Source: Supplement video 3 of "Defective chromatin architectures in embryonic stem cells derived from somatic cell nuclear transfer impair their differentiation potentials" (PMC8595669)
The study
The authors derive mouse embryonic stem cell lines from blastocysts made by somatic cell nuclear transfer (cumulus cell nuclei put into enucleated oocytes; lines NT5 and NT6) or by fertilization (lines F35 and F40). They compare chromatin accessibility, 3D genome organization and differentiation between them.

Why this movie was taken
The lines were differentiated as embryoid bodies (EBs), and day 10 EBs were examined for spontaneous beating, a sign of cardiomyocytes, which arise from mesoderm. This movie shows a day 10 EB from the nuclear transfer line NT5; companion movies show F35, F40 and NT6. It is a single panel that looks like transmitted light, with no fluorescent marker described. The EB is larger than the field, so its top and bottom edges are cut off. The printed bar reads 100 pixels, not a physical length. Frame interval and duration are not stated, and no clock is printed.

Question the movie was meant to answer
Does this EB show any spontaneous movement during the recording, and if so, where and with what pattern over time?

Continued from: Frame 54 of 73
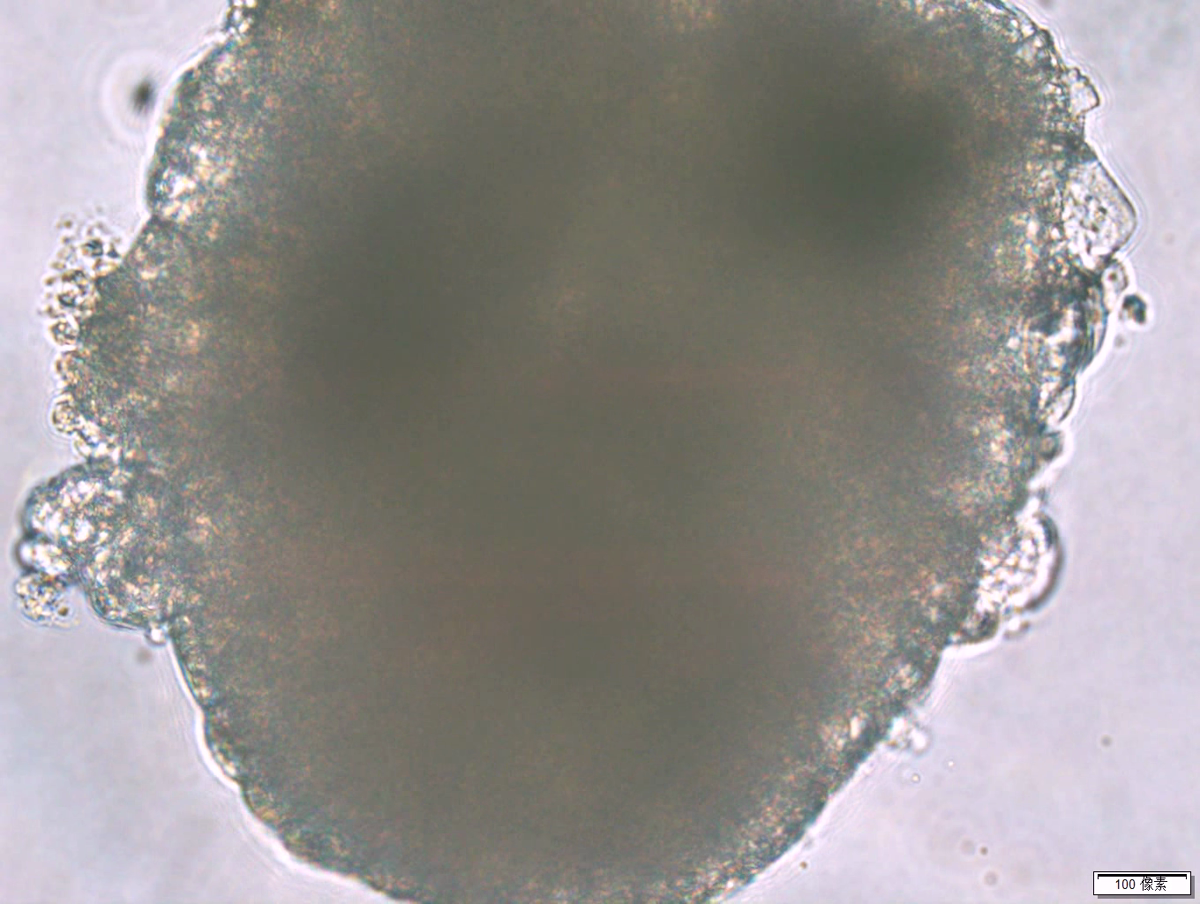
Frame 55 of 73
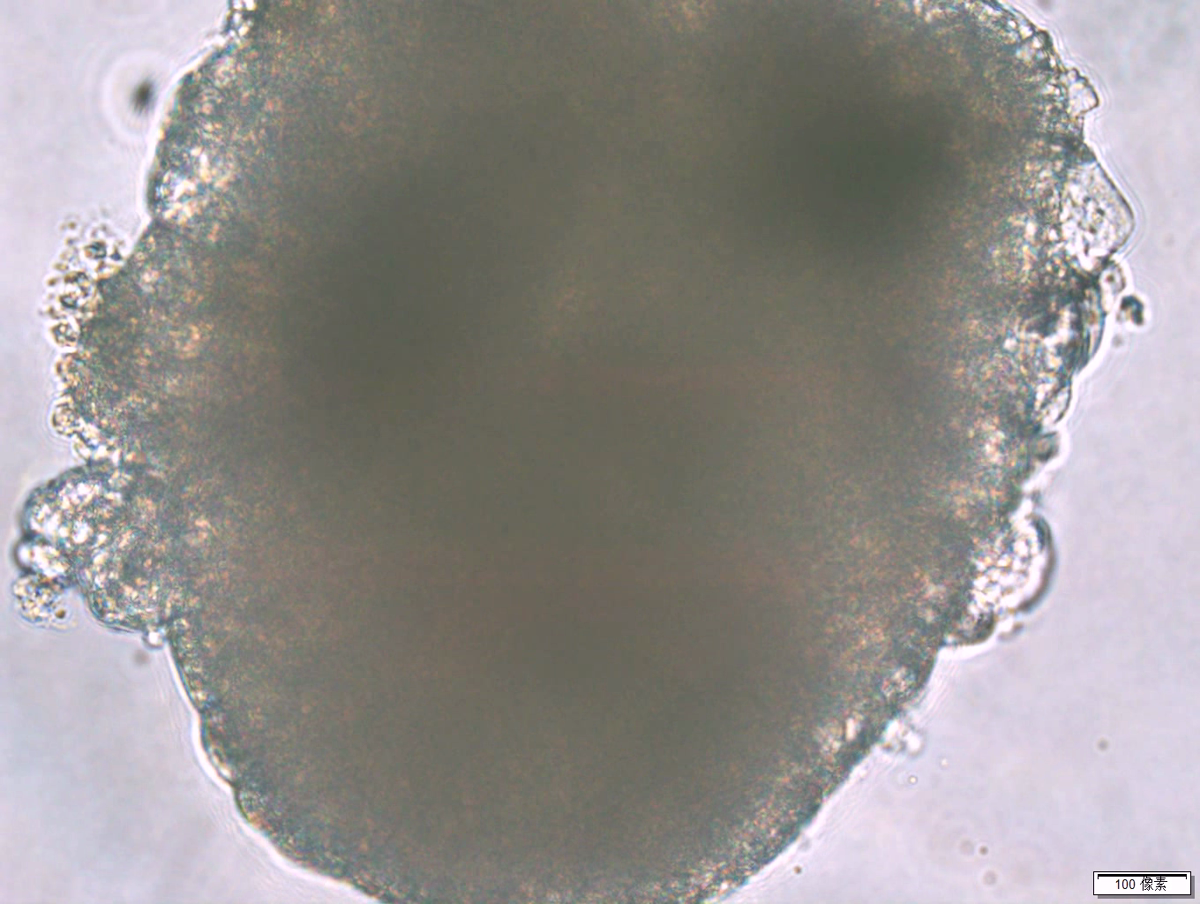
The EB is releasing its eighth pull, closing another out-and-back cycle along the same path. In this single step, the lower left flank springs outward and downward by almost nine tenths of its displacement and the vesicle-like outgrowth opposite returns toward the core. The small bump above the outgrowth travels farthest, the loose material below it moves mainly inward, and the upper right margin shifts least, so this flank swings most around mid-height and is steadier toward the top. The upper left cells return by a smaller amount.

If hidden cardiomyocytes drive this, activation stays brief and ends completely: the stroke occupies two or three frames of a cycle of about seven, which leaves time for calcium clearance, cross-bridge release and elastic recoil before the next impulse.

The free particle off the right flank moves inward and downward, less far inward than the outgrowth, which fits drag by the tissue added to slow drift, though a weak local current remains possible.

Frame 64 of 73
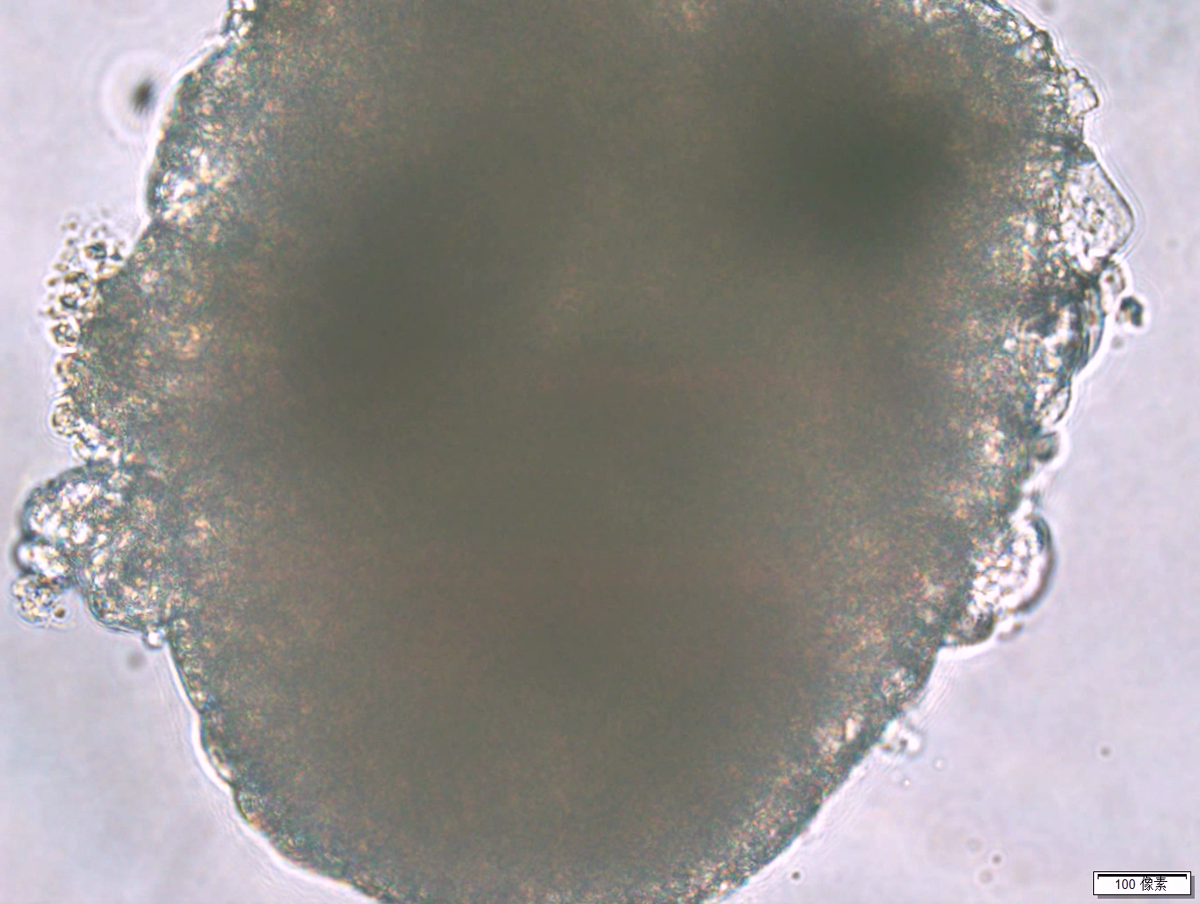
The EB rests through frame 58, then shows a small displacement at frame 59 and in the single repeated picture of frames 60 to 62, and is back at rest by frames 63 and 64. The shift is about a fifth of a full pull but has the same directions: the lower left flank slightly inward and upward, the right flank outward. Its timing fits a beat whose onset was caught at frame 59 and whose tail was caught in the repeated picture, with the peak lost in between; the seven-frame cycle predicts a peak near frame 61.

A ninth beat is therefore likely but not seen at its height. If hidden cardiomyocytes drive the motion, the alternative is a weak beat in which fewer cells were recruited. The small shift at the expected time argues against a pacemaker that simply paused.

The free particle off the right flank keeps drifting downward while the tissue rests, so slow movement of the medium alone does not produce the swing.

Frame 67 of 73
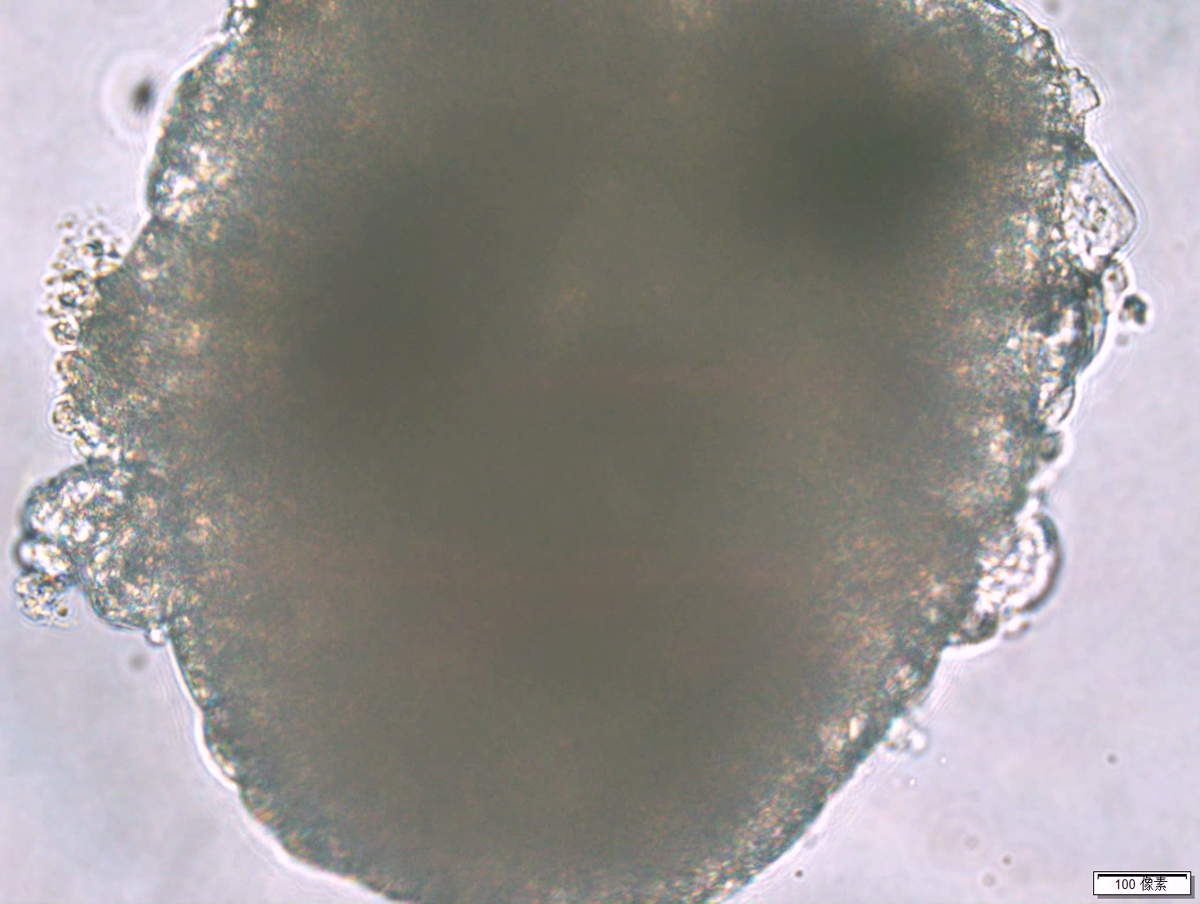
The EB is pulling again at full scale, the ninth pull seen clearly and probably the tenth beat. The tissue holds its resting position from frame 64 through 66. In the single step to frame 67, the lower left flank moves inward and upward and the vesicle-like outgrowth opposite swings outward. The upper left cells move outward and upward by less than half as much and the upper right margin shifts by a similar amount, so the load again falls on the same attachments.

This pull comes thirteen frames after the eighth, close to two cycles, which is what a steady pacemaker would give if the small shift at frames 59 to 62 marked a beat caught away from its peak. If hidden cardiomyocytes drive it, a pause of the pacemaker or its conduction that happened to last almost two cycles is possible but less economical.

The free particle off the right flank drifts downward during the rest, then steps outward with the pull, which fits drag by the tissue added to slow drift. Relaxation has not yet appeared.

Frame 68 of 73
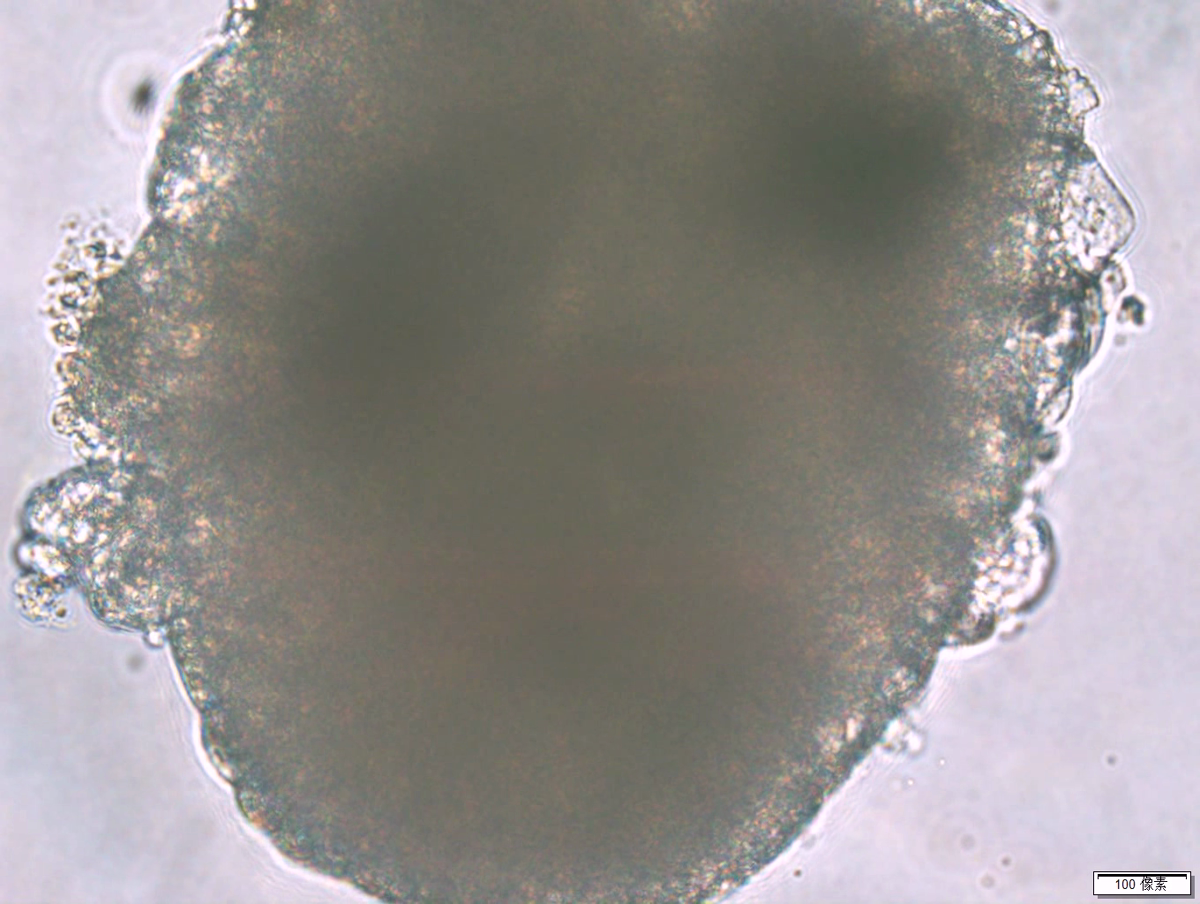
The EB is releasing this pull along the same path. In one frame step its lower left flank springs outward and downward by about three quarters of its displacement and the vesicle-like outgrowth opposite returns toward the core, leaving a small residue still to recoil. The upper left cells also settle inward and downward. On the right flank the small bump above the outgrowth moves farthest, the loose material below it moves mainly inward, and the upper right margin least, repeating the pattern of earlier releases.

If hidden cardiomyocytes drive it, calcium clearance and cross-bridge release end this beat as they ended the others, and the same recoil pattern points to unchanged elastic attachments. The free particle off the right flank hardly moves while the tissue returns, which argues against a broad current carrying the tissue back.

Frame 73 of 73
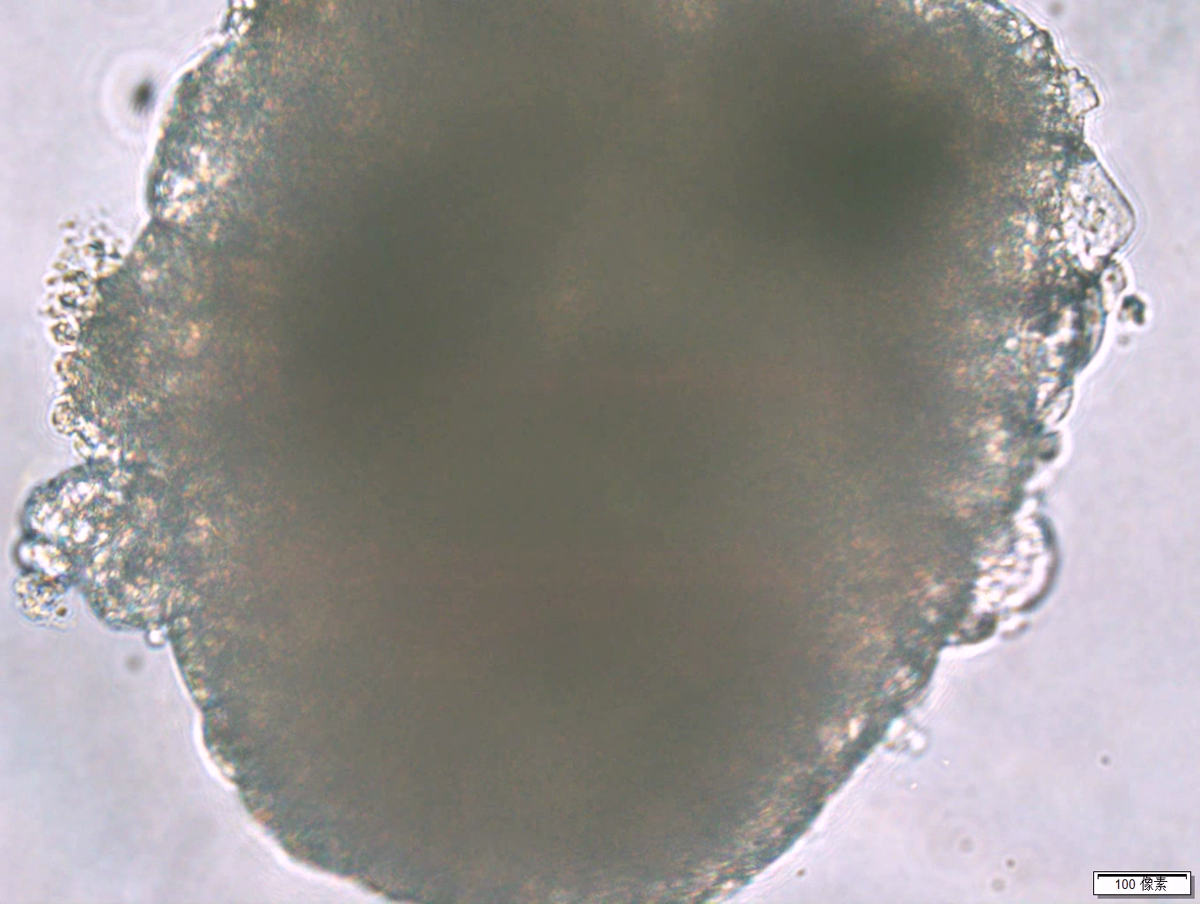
The EB finishes recoiling, rests by the repeated picture of frames 70 to 72, and is pulling again in the last frame. At frame 73 the lower left flank is inward and upward by about two thirds of a full pull, the right flank and its vesicle-like outgrowth are outward, and the upper left cells shift slightly outward and upward. Tissue detail is smeared on both flanks, as expected of fast movement during the exposure, so this is most likely the upstroke of another beat. It comes six frames after the last one, close to schedule, and its relaxation lies beyond the recording.

Overall, this EB makes ten clearly displaced pulls and one partial displacement that probably belongs to another beat, along one path, about seven frames apart. The rhythm is close to regular once the repeated pictures are recognised. A steady cycle, brief strokes, elastic recoil and poor correspondence with particle drift favour a hidden cardiomyocyte patch with one dominant pacemaker. That identity remains inferred without a marker, and the missing time scale leaves the beat rate unknown.

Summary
The EB from the NT5 line behaves like a mass of mixed differentiating tissue driven by a hidden contractile patch that beats at a nearly steady interval. It makes ten clearly displaced pulls along one path, seen at frames 4, 10–12, 19, 26, 30–33, 39, 47, 54, 67 and 73. A partial displacement at frames 59–62 probably belongs to an eleventh beat whose peak was not recorded. All clear pulls but the last are seen to relax. Each stroke rises in one or two frames, recoils mostly within one, with a short tail, and is followed by about three or four quiet frames.

The whole visible rim takes part. The lower left flank moves inward and upward, the right flank outward, and the upper left cells outward and upward by less than half as much; the upper right margin moves little. The lower EB sways without narrowing, while at mid-height the EB widens by about half a percent. The largest excursions are under 1% of the EB's width.

Every tenth frame is one picture shown three times (10–12, 20–22 and so on), so apparent long contractions and uneven pauses at those points are not physiology.

In cardiomyocytes generally, pacemaker depolarization triggers calcium release, cross-bridges shorten the sarcomeres, gap junctions spread the beat, and calcium clearance lets stretched tissue recoil. Mouse EBs develop contractile areas within about ten days, with calcium transients during contractions [PMC10339090]. That sequence would explain the abrupt pull, brief stroke and return seen here. The cells themselves, their voltage and their calcium are not visible, so the mechanism is inferred.

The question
Yes, this EB moves spontaneously as far as the recording shows. The movement spans the visible rim and is largest on the lower left flank and on the right flank from mid-height downward. The pattern is recurrent and close to regular: a peak about every seven frames, with single intervals of about six to eight. This places each repeated picture at the end of its three-frame slot, which is also the placing that makes the beat of the F35 companion most regular; the true capture times are not documented. Read simply by frame number, the clearly seen intervals still cluster near seven, with less regular values around the repeated pictures.

The movie answers clearly that the movement recurs and where it shows, and fairly well that it is rhythmic. It does not give a beat rate, because no time scale is stated, nor does it show the contracting site or prove cardiomyocyte identity.

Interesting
1. The EB returns to nearly the same displaced position in frames 4, 10, 26, 39 and 54, at a steady interval. One dominant pacemaker with near-complete recruitment of the patch would explain this. Moderate confidence. Calcium imaging at a known, faster frame rate would test it; ivabradine should slow the beat if the funny current sets the rate, as in mouse stem cell-derived cardiomyocytes [PMC4575154], and a gap junction blocker would test coupling. The F35 companion also peaks about every seven frames; if both were recorded at the same rate, the two lines can beat at similar rates, but one EB per line cannot compare them.

2. The EB shifts and widens slightly with each beat, while its upper right margin stays steadier. A patch shortening along the line of sight or beyond the cut-off edge could do this at constant volume. The displacement is clear, but the patch's location is a guess. Whole-EB imaging, then sectioning and staining for cardiac troponin T or α-actinin, could locate it. Blebbistatin should stop the motion if actomyosin drives it, while a local medium pulse should not depend on it.

3. The vesicle-like outgrowths and two dense inner regions persist throughout. They could be endoderm-lined cysts and dying or packed tissue; low confidence. GATA4 or SOX17, cleaved caspase-3 and nuclear staining on sections would test this.

